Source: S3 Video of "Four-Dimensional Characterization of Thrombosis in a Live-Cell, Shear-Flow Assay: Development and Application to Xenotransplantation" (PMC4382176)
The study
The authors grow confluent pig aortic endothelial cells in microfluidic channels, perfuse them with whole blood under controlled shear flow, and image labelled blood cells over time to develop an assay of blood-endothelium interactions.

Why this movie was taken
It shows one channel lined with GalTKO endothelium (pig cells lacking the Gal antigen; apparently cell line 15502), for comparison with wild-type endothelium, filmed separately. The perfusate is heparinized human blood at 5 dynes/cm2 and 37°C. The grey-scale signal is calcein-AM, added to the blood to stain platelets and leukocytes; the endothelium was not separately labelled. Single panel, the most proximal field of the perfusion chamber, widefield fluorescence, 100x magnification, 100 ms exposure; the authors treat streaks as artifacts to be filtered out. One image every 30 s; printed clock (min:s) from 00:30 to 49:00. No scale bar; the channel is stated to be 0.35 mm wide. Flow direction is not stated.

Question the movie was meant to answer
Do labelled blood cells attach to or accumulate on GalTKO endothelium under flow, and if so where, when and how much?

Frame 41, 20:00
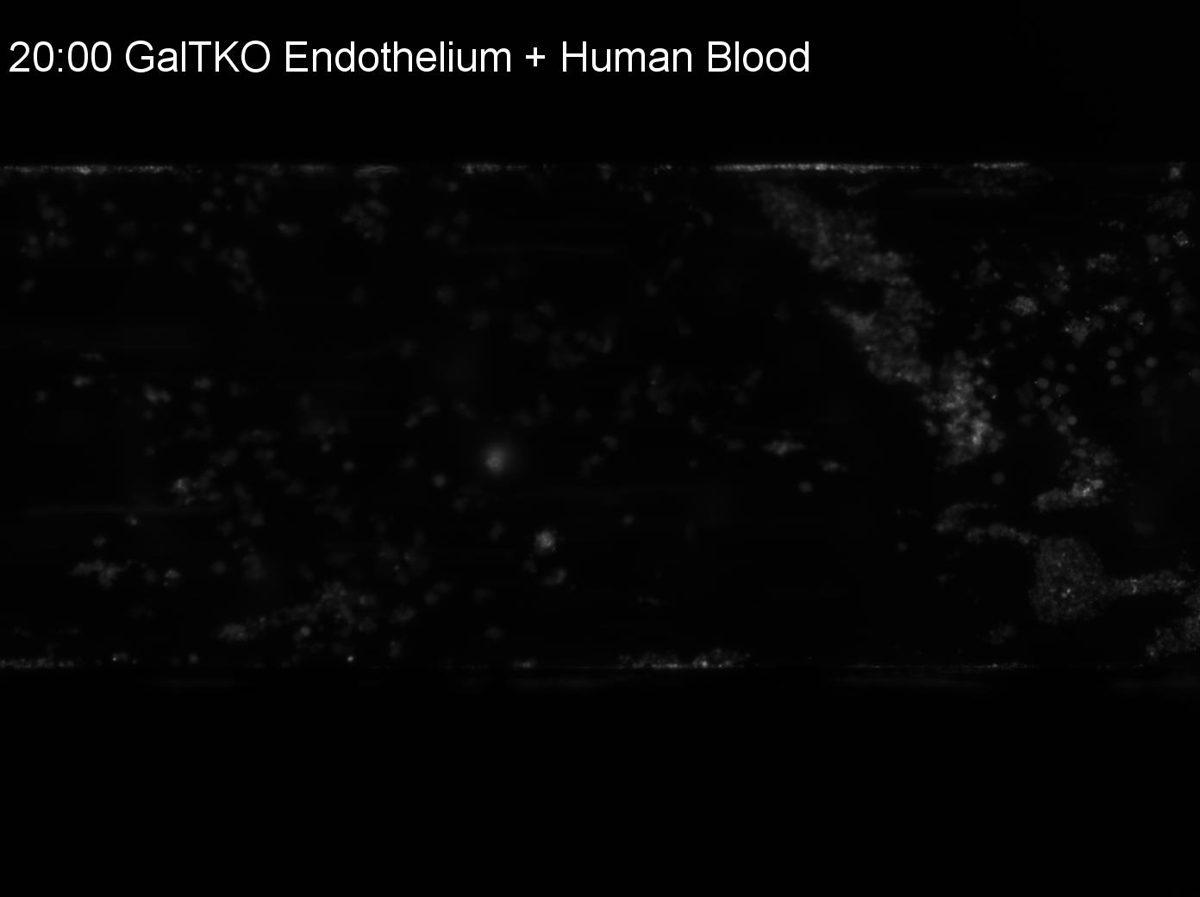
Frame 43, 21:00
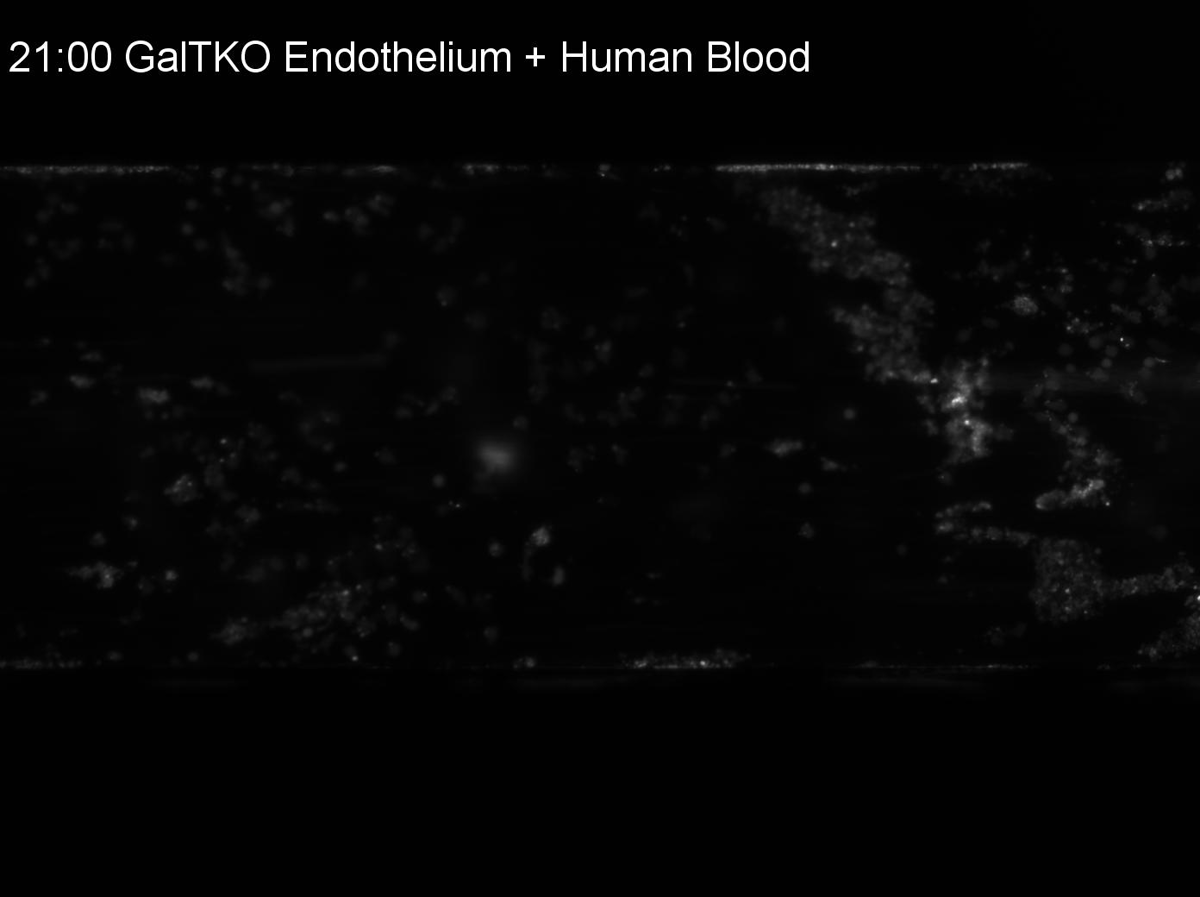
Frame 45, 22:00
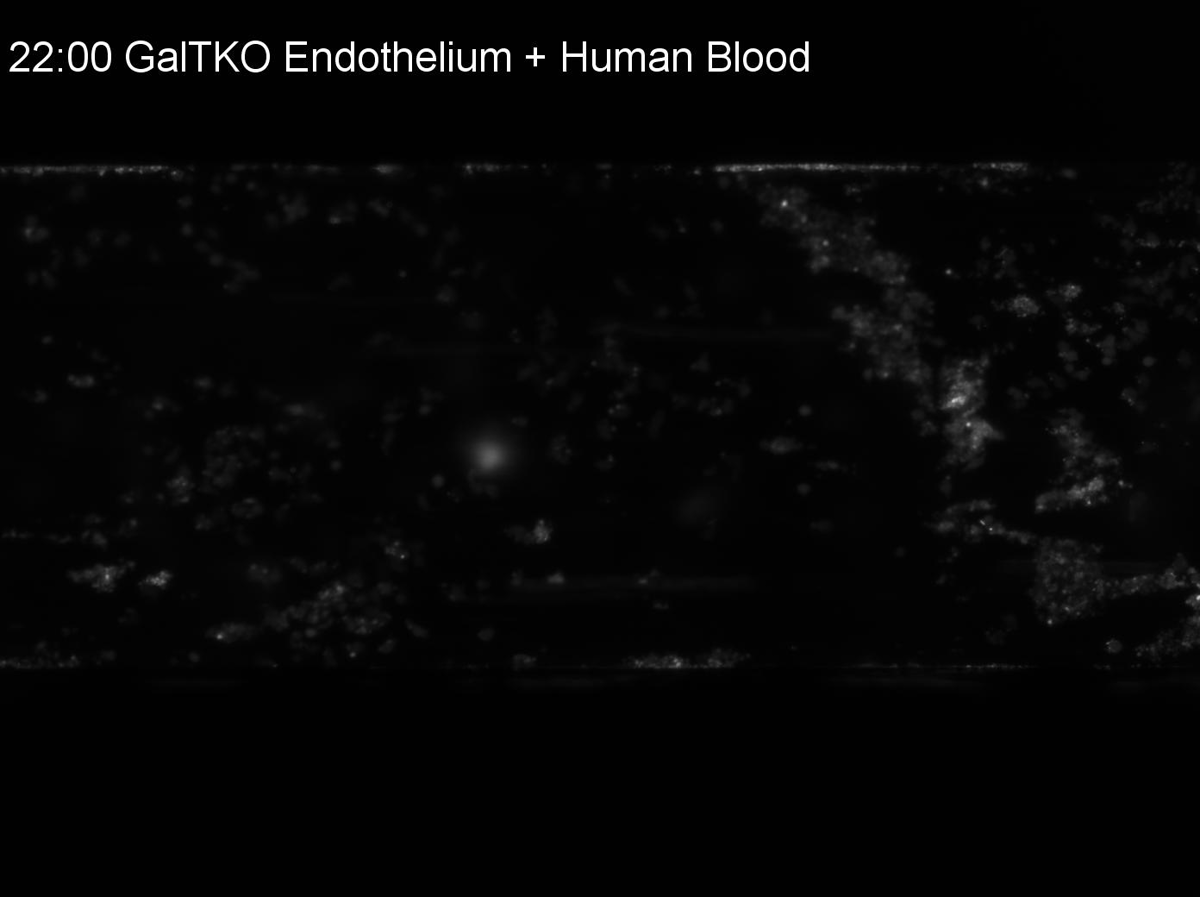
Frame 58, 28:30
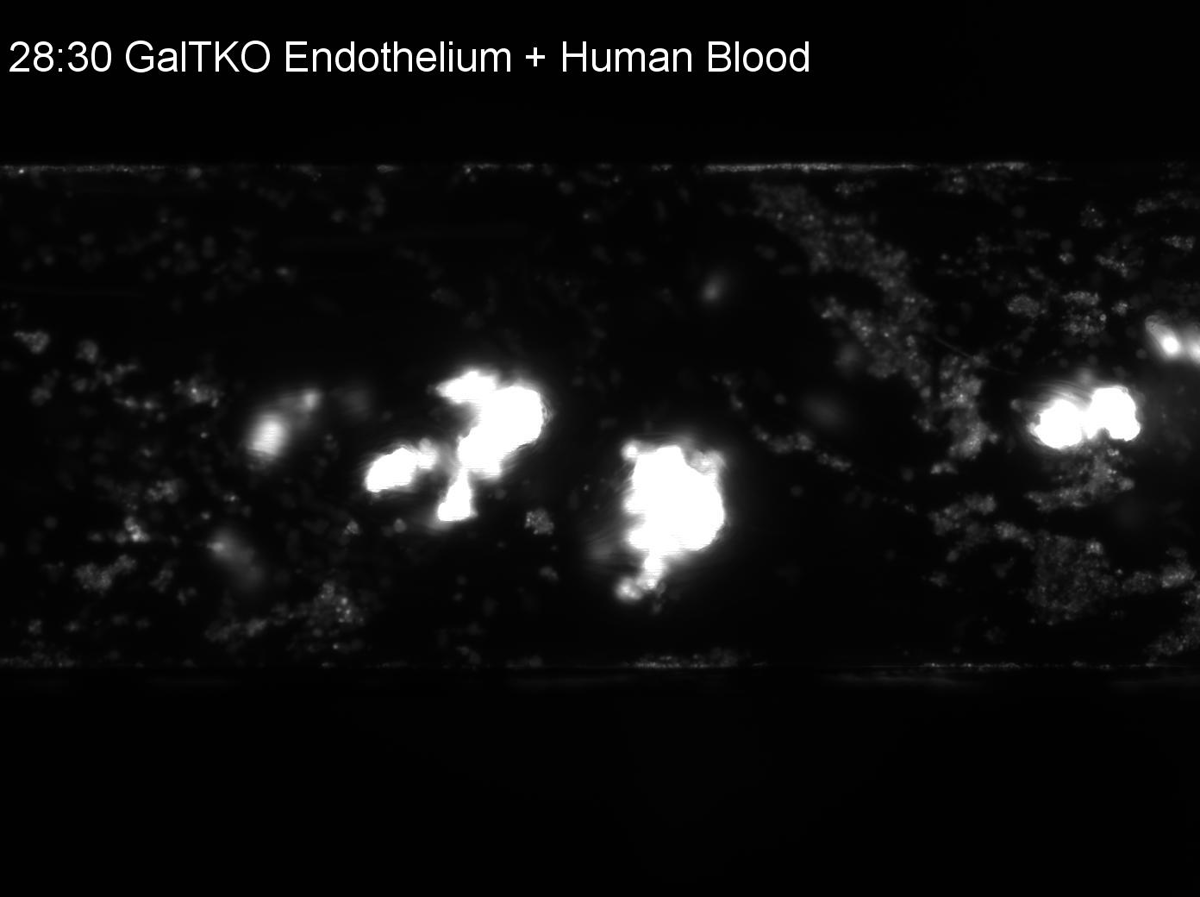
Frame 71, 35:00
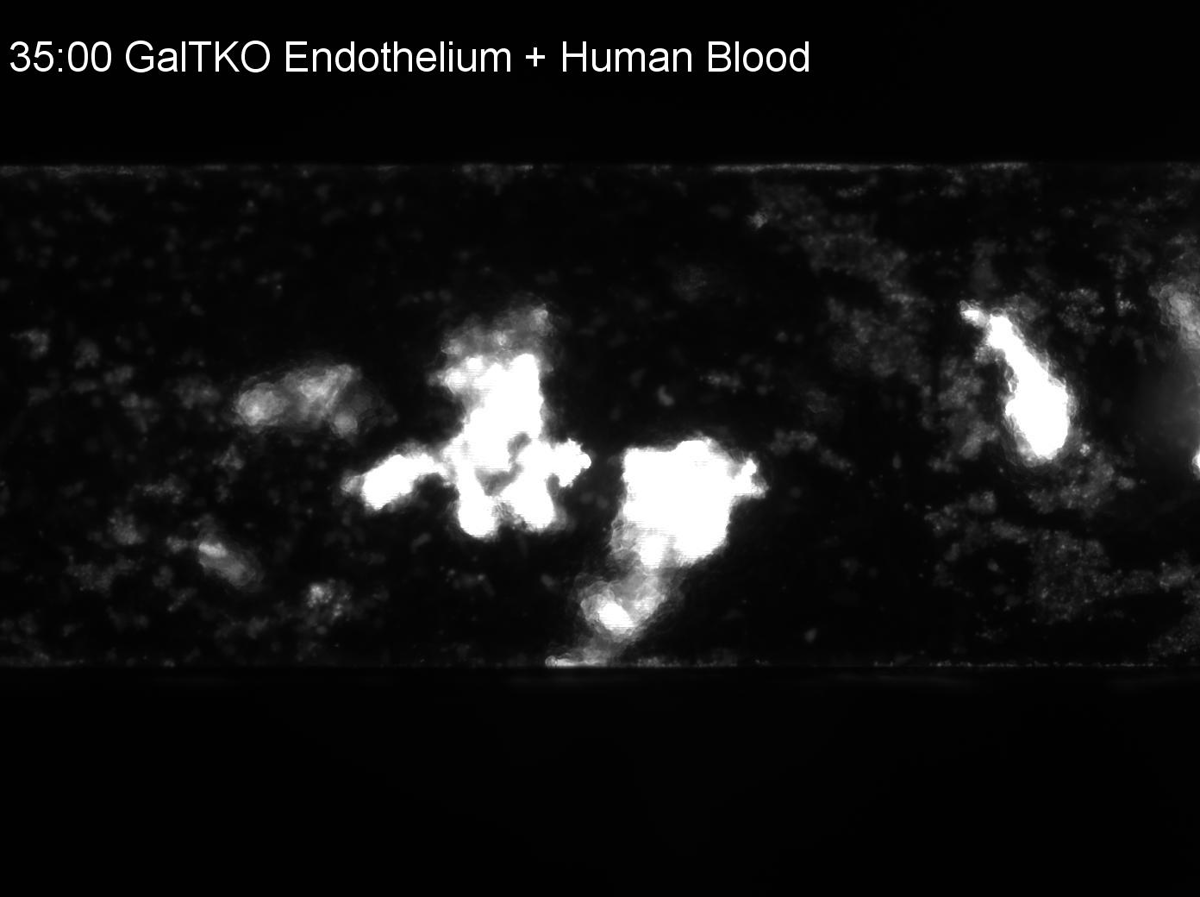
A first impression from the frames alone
Several separate sites grow bulky masses within about 90-120 s of each other. Frames: at 26:30 only two compact mid-channel bodies are bright. By 28:00-28:30 both are large, the oblique band carries a large mass, and further hazes and edge masses are held hundreds of micrometres away. Independent local growth should be staggered. Inference: a shared trigger acted, such as a bolus of circulating aggregates, a field-wide rise in platelet activation, or a fall in flow. A streak at 28:00 still implies roughly 1.5 mm/s if scaled by the channel width, so complete stasis did not come first.

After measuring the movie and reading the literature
Clot sites surge together on modified endothelium
In one channel lined with Gal-deficient pig cells, six clot sites that first appeared minutes apart all swelled within about one to two minutes of each other, a tightness not seen as a rule in the one normal-endothelium channel available; why they did so is not shown.

The cause cannot be tested here: the movie has one GalTKO field, one frame per 30 s, no pressure record and no activation marker, and no sister channel can be opened. What follows separates the seen from the inferred.

Seen. For about 20 min labelled cells form only a thin carpet. Blurred seeds then attach at different times: one near 19.5-20 min, a second near 22, two hazes near 25.5-26. All six sites named by the first reader then become bulky, with half-rise at 27.0-28.0 min. Automatic site picking is less flattering but agrees: 6 of 8 sites between 26.5 and 28.5 min, with two later at 29.0 and 31.5. Bright area grows from 830 um2 at 26:00 to 23,906 at 30:30 and then levels off. Wall and quiet-patch brightness do not change. So the observation holds for bulk growth, not for first attachment.

Contrast. The single wild-type movie spreads its 16 automatic sites over 13.5 min; random sets as tight are 0.15-0.24%, but 1 of 16 neighbouring sextets was as tight. It is another genotype, not a replicate, so coincidence or local coupling stays possible (about 16%).

Inferred. In the burst 55% of new area came as pieces 15-29 um thick, bright streaks curve past the masses, and WT frames show whole aggregates arriving. I favour retention of circulating aggregates on seeds, but only at about 40%. Four measurements speak against it: 0 of 6 earlier frames with large passing clumps led to growth; such clumps were not clearly commoner during the burst; WT grows by blobs too; and platelet supply is ample for ordinary deposition, given counts near 231,000/uL. A field-wide rise in activation or stickiness is almost as likely (32%). Streak speeds do not fall at the burst and are lowest after it, so falling flow is a weak trigger.

Source paper. It calls streaks presumed emboli and reports delayed GalTKO thrombosis, but no per-site timing. Fig. 1B skips the burst, and its 30, 40 and 50 min panels match frames printed 24, 32 and 40 min: figure labels and movie clock disagree by 1.25. The nearest kinetic work opened describes lag then rapid platelet accumulation at far higher shear.

Verdict: a real near-synchronous take-off in one channel, cause unknown. The sister channels would decide: a burst at the same minute in all points to the blood; in this one alone, to its upstream segment.

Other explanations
1. Field-wide rise in platelet activation or seed stickiness, about 32%. FOR: A and B enlarge slowly from 24:30 before the jump; earlier emboli did not stick; mixed rim-and-blob growth. AGAINST: growth stops by 30:30; flat platelet layer and quiet patch do not brighten together. No marker.
2. Coincidence of independent lag-then-fast growth, or neighbours coupled by flow, about 16%. FOR: one channel, sites chosen after the fact, sites correlated, 1 of 16 neighbouring WT sextets equally tight. AGAINST: random WT sets this tight are 0.15-0.24% with automatic sites; 0 of 20,000 with hand-picked sites. WT is another genotype, not a null.
3. Fall in flow, about 10%. FOR: upper streak speeds drift down earlier (p90 2.9 to about 1-1.6 mm/s); pressure drive. AGAINST: no drop at the burst (max 2.26 in frames 47-53, 2.49 in 54-59, 3.08 in 60-69); lowest (1.04) in 70-80, after the plateau. Streak lengths are noisy and depth-dependent.
4. Gain or focus artefact, about 2%.

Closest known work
PMC4382176 (opened, source) is nearest for system: same movie, delayed thrombosis and presumed emboli; no per-site timing.
PMC7596481 (opened at passages, 38) is nearest for kinetics: lag phase then rapid platelet accumulation. Differs: stenosis, shear above 3,000/s, no multi-site timing.
PMC7911484 (opened at passages, 39): blood over fixed human endothelium; no site synchrony in passages read.
PMC6915557 (abstract only, 29): image analysis of aggregates on perfused endothelium.
Left as new: only that several sites in one low-shear GalTKO channel take off together. Six title/abstract searches (28, 29, 33-36) found no such report; that is weak evidence of absence.

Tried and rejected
Gain jump (constant wall and patch, 30). Downstream-sweeping front (tile r 0.14 and 0.41, 30). Single-frame bolus (largest steps in frames 55-57, 10). Sudden flow stop (14). My earlier argument that platelet supply rules out single-platelet growth was withdrawn after measuring piece size and reading platelet counts (41, 44). Hand-picked sites (37) overstate tightness; automatic sites (40) are reported beside them. Seed list at threshold 100 (13) fragments the WT platelet layer. First streak detector (12) too noisy. Transit detector (40) misses faint or defocused clumps and those crossing existing masses.

